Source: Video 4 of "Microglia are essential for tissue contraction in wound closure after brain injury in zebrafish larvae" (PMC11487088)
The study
The authors stab the optic tectum of living, anaesthetised zebrafish larvae (4 days post-fertilisation) with a fine insect pin, film the hours that follow, and study how the tissue and its cells respond to the wound.

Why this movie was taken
It is part of the section looking at microglia and the tissue around them in injured larvae. The fish is Tg(her4.3:GFP-F); Tg(mpeg1:mCherry), with no drug or mutation mentioned. Green is membrane-tethered GFP in the processes of radial glia, which the paper calls astrocytic processes. Red is mCherry in mpeg1-expressing cells (macrophages/microglia), which the paper treats as microglia in this injury model. Single panel; each frame is a maximum intensity projection of a confocal 3D stack, 15 min apart. The printed clock runs from 00:00:00 to 10:28:36 (h:min:s). The text gives a 4 to 24 h post-injury window for these recordings; the exact time after injury at clock zero is not stated. Scale bar 50 µm.

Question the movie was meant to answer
Do the astrocytic processes and the microglia in the injured tectum change over these hours, and if so where and how?

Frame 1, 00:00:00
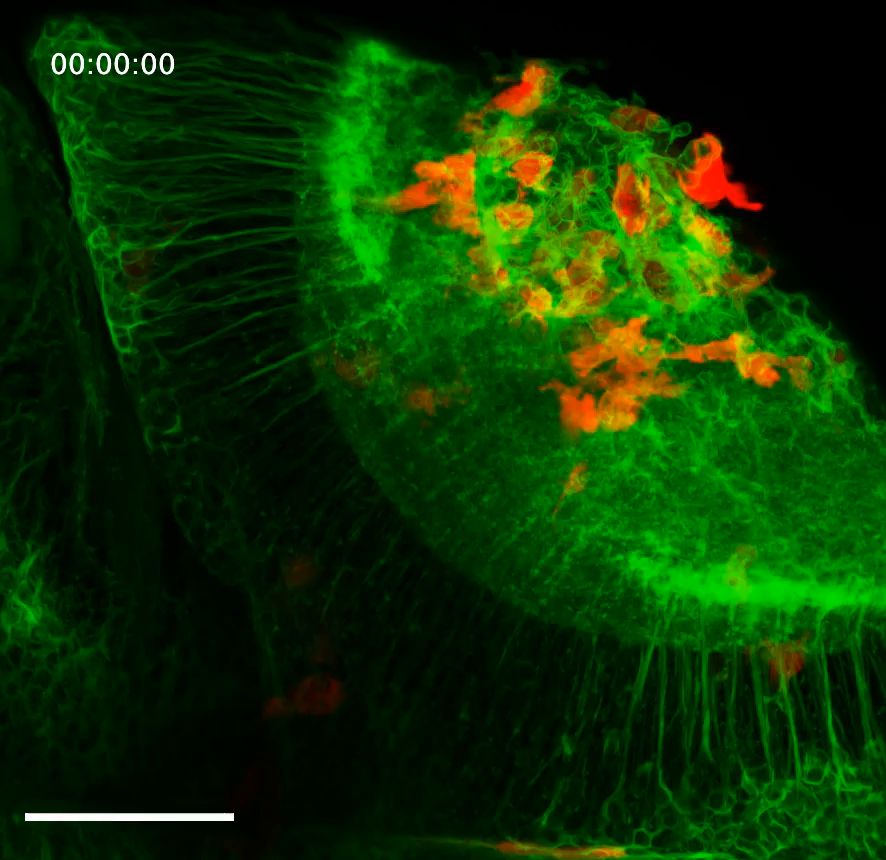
The optic tectum's radial glia and microglia are already responding to the stab as filming starts. Radial glia, outlined by membrane GFP, do the work of astrocytes in the larval fish brain. Their somata line the ventricle, seen here as honeycomb outlines at the tectal margins, and each sends a process through the layer of neuronal cell bodies, which is unlabelled and so dark, into the neuropil, where it branches among synapses and reaches toward the brain surface. Away from the injury this architecture persists as parallel shafts feeding a fine, felt-like neuropil meshwork.

At the outer edge of the neuropil the meshwork gives way to coarse loops, thickened strands and rounded gaps, so this is probably the stab site. Most mCherry-positive microglia are packed there, many rounded or stubby and a few with short arms, while only scattered, fainter cells lie elsewhere. Microglia are known to migrate to injury and clear debris; this crowding fits recruitment that happened before clock zero, though the arrival itself was not filmed. Where the two markers overlap, microglia may hold glial membrane or simply lie above or below it in the projection.

The hours ahead test whether the glial processes reorganise, and whether the microglia stay or disperse.

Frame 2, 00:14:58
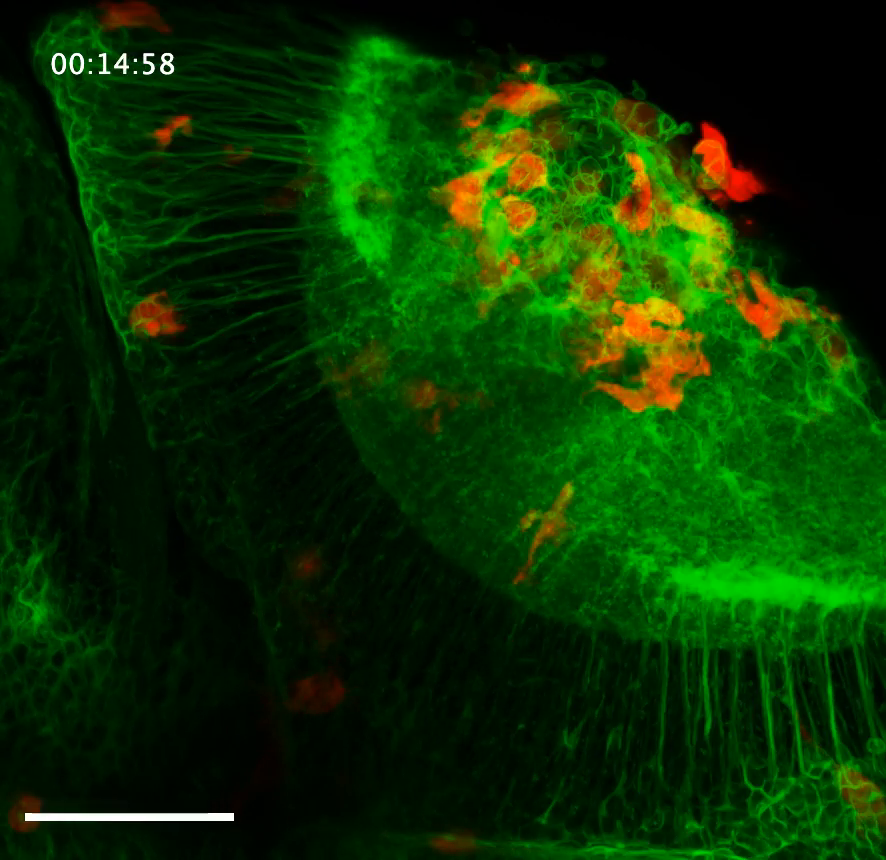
The microglia are the fast-moving partner here, while the radial glial scaffold barely changes. In 15 minutes, cells at the edge of the wound cluster reshape. The group nearest the ventricle pulls in an arm of roughly 15 µm, the deep group rearranges into broad, lobed bodies around a gap, and the strand that linked it to the cells near the surface is gone. Such speed fits actin-driven crawling and protrusion, probably as cells probe or clear debris. Two rounded microglia inside the wound stay in place, perhaps because they are occupied with engulfed material. A lone cell in the intact neuropil stretches to about twice its length, but has not headed clearly for the wound.

Glial shafts and felt persist, as do the wound's coarse loops. More mCherry-positive cells now show among the shafts and near the ventricle. They may be patrolling cells, but the ventricular honeycomb also changed, so a depth shift could have brought some into view; recruitment is not established.

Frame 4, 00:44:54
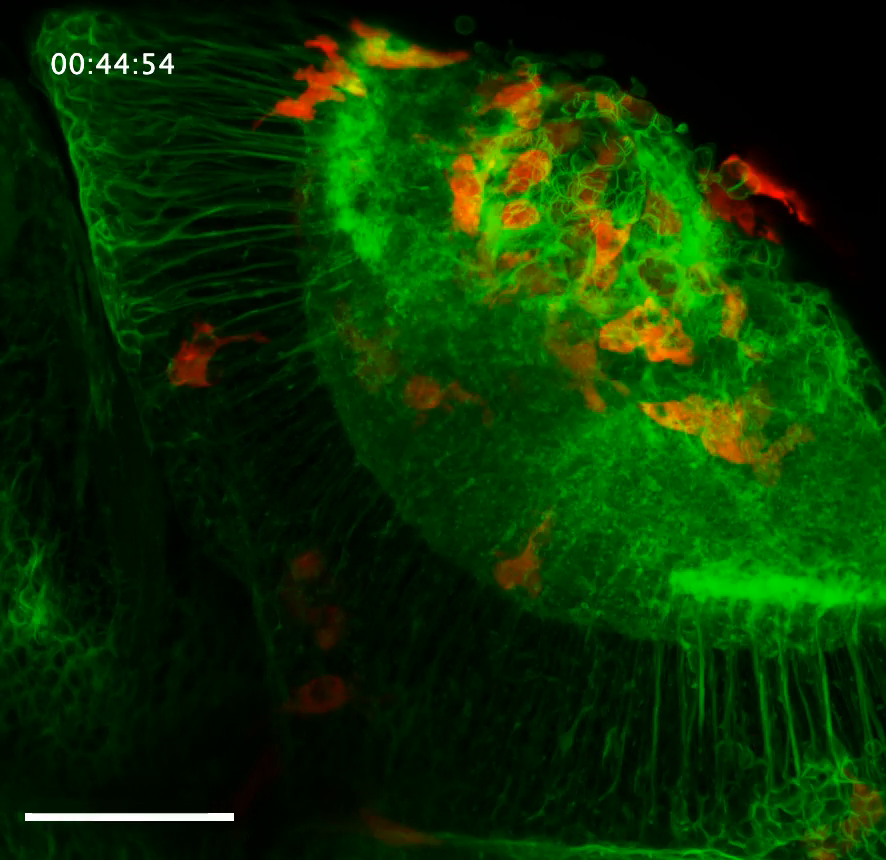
The microglia are now clearly travelling, and in several directions, while the radial glial scaffold holds. One cell that was near the ventricle appears to crawl along the glial shafts, reaching the neuropil edge on the wound's side at roughly 1 µm per minute; this favours real migration over the depth shift suspected earlier. A ventricular microglia also leaves the wall and extends an arm toward the neuropil. The lone neuropil cell slips into the cell-body layer, then turns back, which looks more like patrolling than a response to a wound signal.

At the wound's deep edge, the clustered microglia break up, and a broad, lobed cell now lies farther into the neuropil. Another there contains round dark spaces, probably phagosomes with unlabelled debris. The two rounded microglia remain in place, so wound cells differ in mobility.

Glial loops and thick strands persist even where microglia have moved off, so this texture is not just overlap with them.

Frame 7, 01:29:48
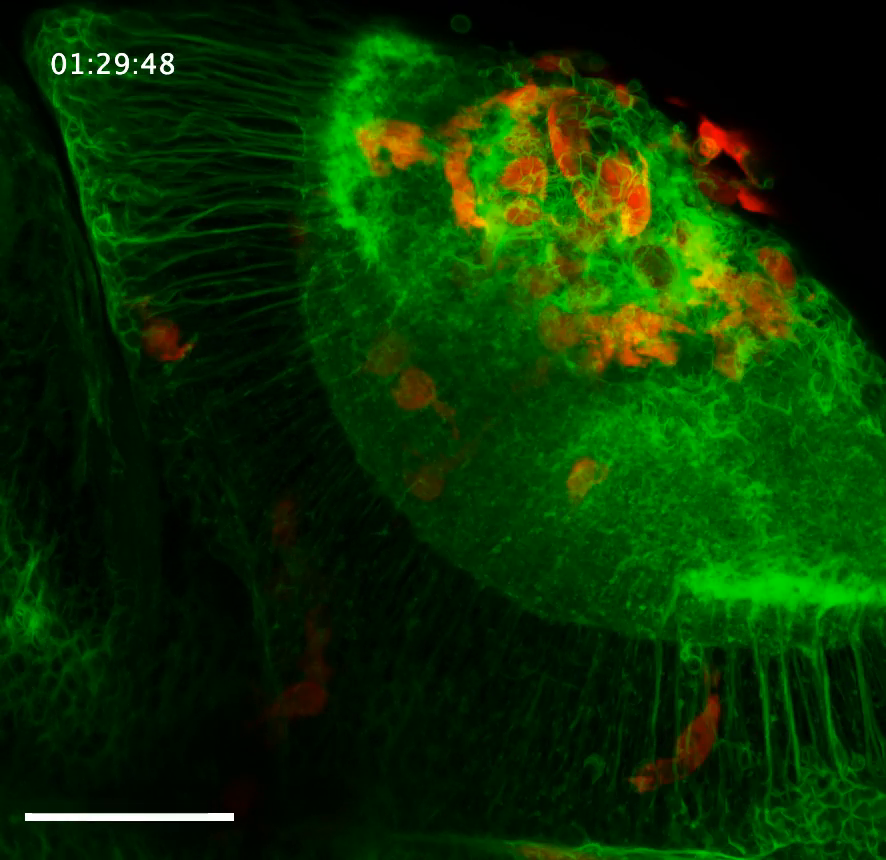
Microglia are now converging on the wound from several sides while the radial glial framework stays put, so recruitment is being filmed rather than inferred. One cell enters along the tectal surface and crawls into the outer margin of the cluster. Another leaves the surface at the neuropil's edge and moves roughly 20 µm inward toward it, while its neighbour departs. The lone neuropil cell rounds up and advances about 25 µm woundward, which weakens the purely patrolling reading. The pull is not universal: the cell near the ventricle extends two arms, then retracts and rounds up at the wall.

The broad, lobed cell is gone from the deep edge within 15 minutes, so the breakup noted earlier did not last, and the cluster is compact again. Inside it, the two rounded microglia stay put, while thin curved mCherry profiles around a patch of glial loops give way to thick bodies overlapping them. These may be engulfing glial membrane, though projection overlap could look alike. Shafts, felt and coarse strands persist.

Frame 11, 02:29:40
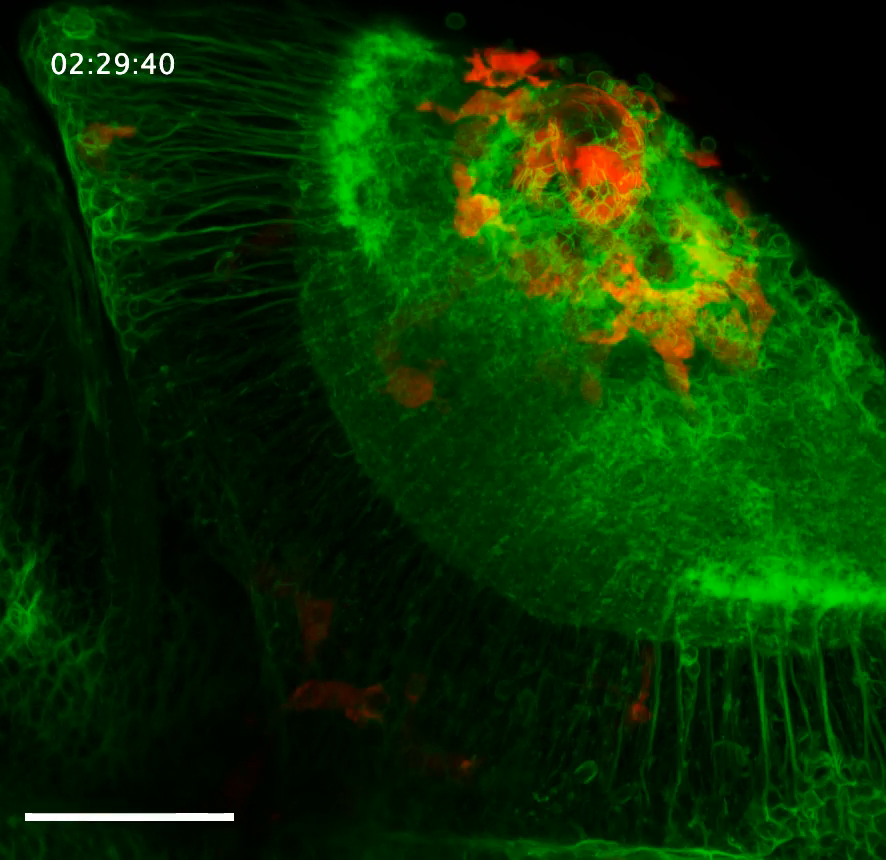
The wound microglia are switching from sitting to large-scale remodelling, probably driven by phagocytosis. In the outer wound, separate rounded bodies first give way to a broad mCherry-positive mass partitioned by GFP-lined round compartments. Within the last 15 minutes this becomes a dense, bright body capped by a roughly 15 µm dark space with a thin mCherry rim. A swollen phagosome or a merged vacuole would look like this, but so would several microglia encircling debris. The two rounded microglia hold until about 01:59 and then lose their outlines, so their immobility was temporary.

At the deep edge, the compact group breaks apart after 01:59 and sends arms of up to about 20 µm into the neuropil, then partly regroups. A faint, elongated cell approaches from deeper neuropil at about 1 µm per minute, which supports continuing recruitment. The lone cell can no longer be followed, and microglia along the surface and ventricle keep moving in other directions. Distant glial shafts and felt persist; glial change is confined to the loops that microglia are handling or overlapping.

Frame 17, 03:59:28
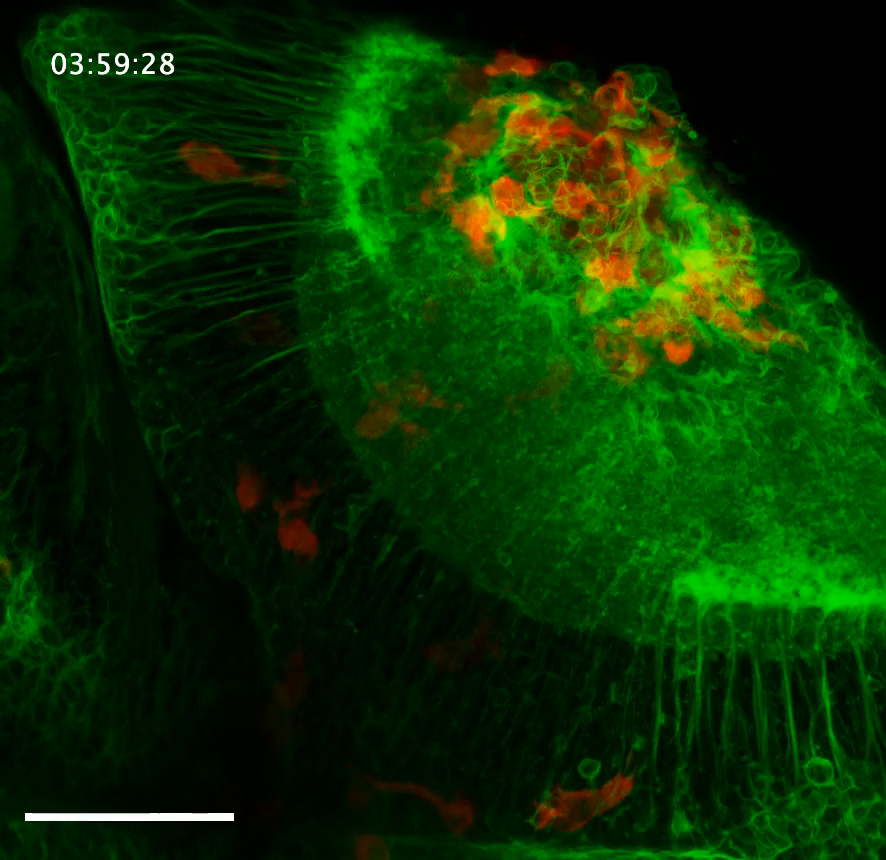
The microglia in the outer wound hold a giant engulfing structure together for over an hour, then it opens toward the tectal surface. The dark space noted earlier has filled with GFP-lined compartments by 02:44, so it was not a stable vacuole. The mCherry-positive body then keeps remodelling: by 03:14 a thick curved rim wraps a nest of glial loops, and by 03:44 it is a rounded sac. Within the next 15 minutes the rim is gone, smaller microglial bodies lie among exposed loops, and a GFP-lined bulge with an mCherry-positive cell beside it pushes out beyond the surface above the nest. Some contents were probably expelled as the enclosure gave way, although microglia may simply have separated. GFP in the nest, compared with nearby felt, is about a fifth to a quarter lower than at 03:14. Expulsion, displacement or digestion of glial membrane could do this, as could a change of depth; many loops survive.

At the deep edge, microglia withdraw their arms into rounded, compartment-filled bodies, probably phagocytic. Elsewhere traffic is mixed: a microglia from the ventricular wall appears to reach the neuropil edge by 03:14, then back up, while one on the surface moves away from the wound. Distant glial shafts and felt persist.

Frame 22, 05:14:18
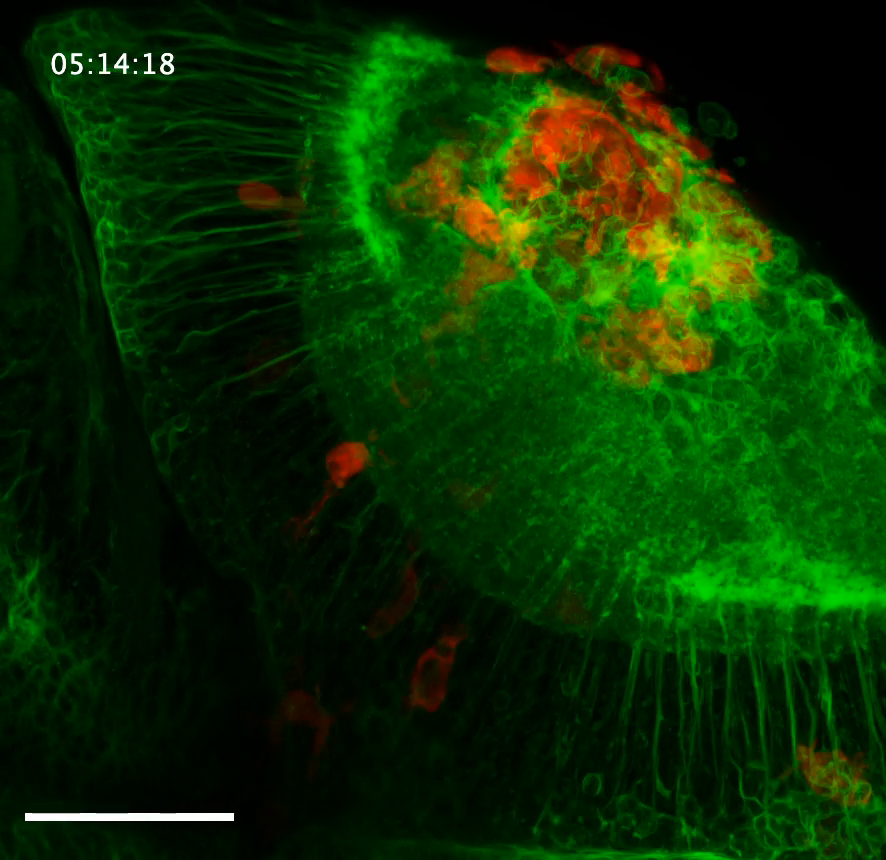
The radial glial felt beside the wound has begun to move inward, while microglia rebuild their enclosure around the glial loops. After whole-tectum drift is allowed for, felt within about 55 µm of the wound centre has moved roughly 1.5 µm toward it since clock zero, nearly all of that after 03:59, whereas neuropil beyond about 75 µm has not converged. A glial strand running from the wound into this neuropil, already faint at 03:59, sharpens by 04:29, fades, and is clear again at 04:59 with its upper end tented along the nest border. This looks like processes bundled under tension, and in a faster recording from the same study GFP-positive processes gather into a bright junction as a microglia passes. Force is not measured here, so microglial pulling is probable rather than shown; collapse of damaged tissue could also draw the felt in.

An mCherry-positive arch re-forms over the nest by 04:14 and still caps it at 05:14. GFP-lined sacs of about 10 to 20 µm now sit outside the tectal surface above the nest, probably expelled fragments, and flattened microglia line that surface. At the deep edge, microglia form a compact, compartment-filled cluster.

A faint neuropil microglia stretches woundward and probably joins the ventricular side of the wound, about 35 µm in 75 minutes. Another stalls at the neuropil border, while a ventricular-wall cell travels some 60 µm without approaching. Recruitment remains selective.

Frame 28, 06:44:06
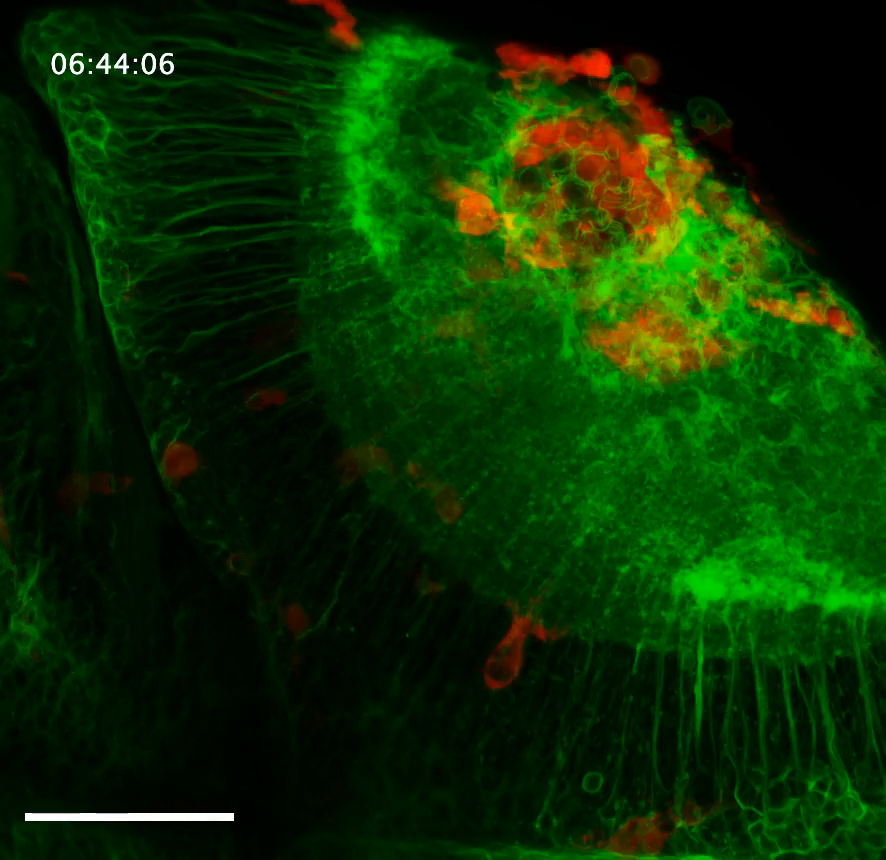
The microglia in the outer wound close their arch into a nearly complete enclosure around the glial loops. The mCherry-positive rim extends down both flanks, and by about 06:14 it outlines a nest roughly 40 µm across that still holds at 06:44. The enclosure has not broken up again, so after one failed attempt this one is lasting longer. GFP loops persist inside, now mixed with mCherry-positive rounded compartments, so microglia are probably working debris down piecemeal. Overlap in depth remains possible.

The deep-edge cluster stays compact, while a cell beside the wound narrows and disappears after 06:29. Microglia newly occupy the tectal surface on both sides of the wound at 06:44. Another microglia crawls to the neuropil border, extends a branched arm there and stalls, as one did earlier; this boundary may slow entry.

The felt close to the wound keeps its inward shift, now about 2 µm, while farther neuropil still shows none. The glial strand waxes and wanes but again runs from the nest into the neuropil at 06:44, so it is a recurrent bundle rather than steady thickening. Along the surface side, round gaps about 7 µm across, the size of cell bodies, now show in felt some 50 µm or more from the nest. Neurons newly outlined by coarser processes would do this, as would a slightly different depth. Distant shafts hold.

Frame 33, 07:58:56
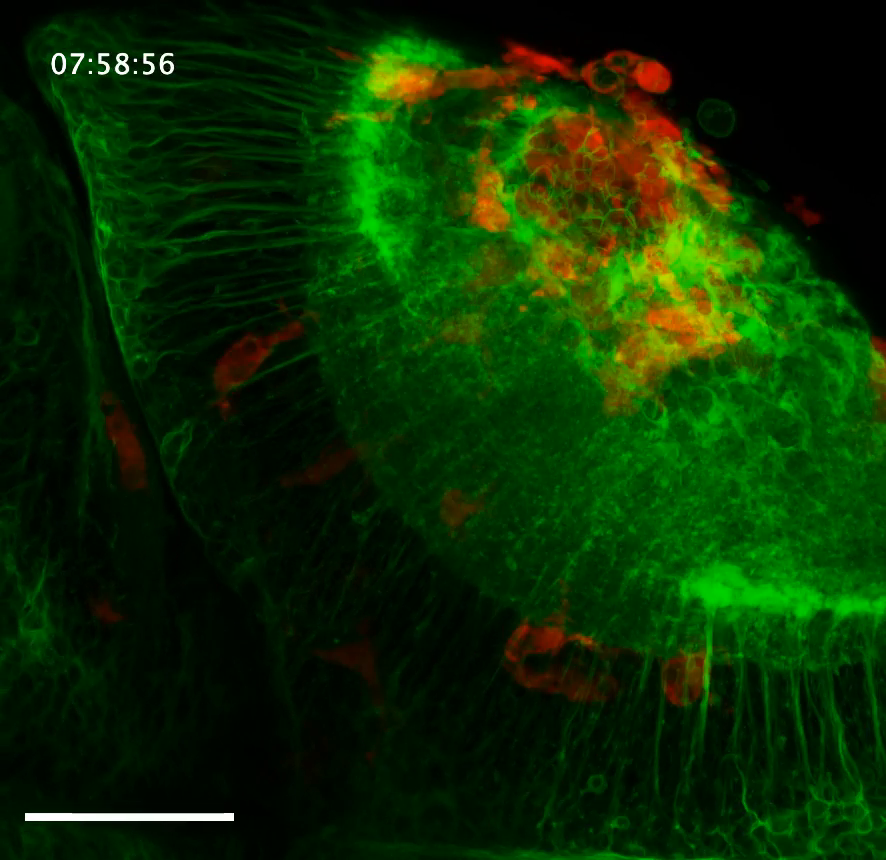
The outer-wound microglia loosen their enclosure but keep working on the nest, and glial membrane there is thinning. By 07:14 the continuous rim has broken into separate bodies at its border, and by 07:58 mCherry is spread among GFP-lined compartments across the nest. This better fits cells pushing between pieces of debris than a sealed enclosure. The compartments still fill a similar area, yet GFP within it, compared with nearby felt, falls by a further tenth or so since 06:44. Piecemeal digestion or sweeping of membrane out of the nest would do this, although a change of depth could contribute.

Recruitment continues. A surface microglia on one flank extends inward and probably merges with the deep cluster by 07:14; the cluster then sends a lobe into the neuropil. On the other side, a cell, probably the surface one seen earlier, settles at the neuropil's outer margin by 06:59, then stretches woundward to almost 40 µm. Two ventricular-wall cells move outward through the glial shafts, and one halts at the neuropil border. Another there curls around a dark space, so the border may be a place where microglia work rather than simply a barrier. A rounded cell inside the intact neuropil stays where it is throughout, so not every microglia answers the wound.

Dense GFP persists between nest and cluster, while distant shafts hold.

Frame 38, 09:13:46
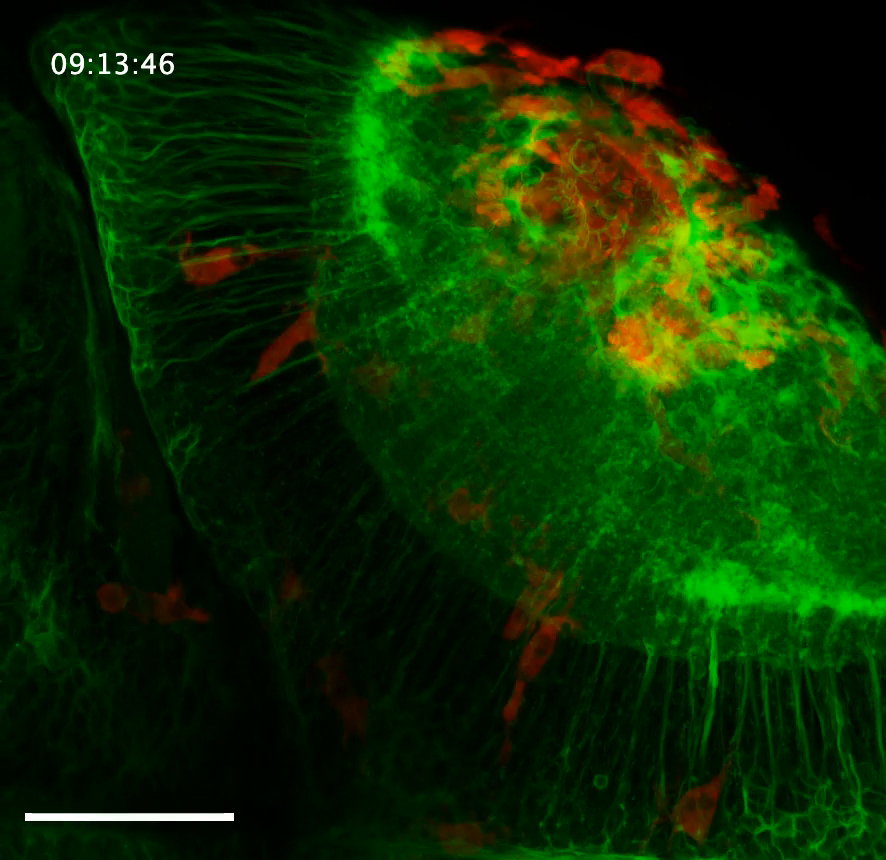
The outer-wound microglia are still reworking the nest, which goes on holding little glial membrane. Rounded mCherry-positive compartments rearrange every 15 minutes, a thick band re-forms along the surface side by 08:58, and by 09:13 the GFP-lined compartments look smaller and more crumpled. GFP in the nest, compared with nearby felt, is roughly 40% below its level at 03:14. Piecemeal digestion fits this slow loss; compression or a different depth could explain the crumpling alone. The deep cluster first spreads, then by 08:43 contracts into a compact body, probably as cells pull in arms around cargo. A short mCherry process leaves it by 08:43, and by 09:13 a thin, branched extension can be followed faintly for about 40 µm into the neuropil. This may be one probing arm, or an arm lying end to end with a faint cell.

At the neuropil border away from the wound, the curled microglia opens up and by 08:28 stretches along the glial shafts. Its neighbour leaves, crawling roughly 30 µm back to the ventricular somata. That weakens my idea of the border as a fixed worksite; these cells seem to patrol, perhaps using the shafts as tracks.

Felt beside the wound remains drawn about 2 µm inward, most clearly on its deep flank, while farther felt and shafts show no such convergence.

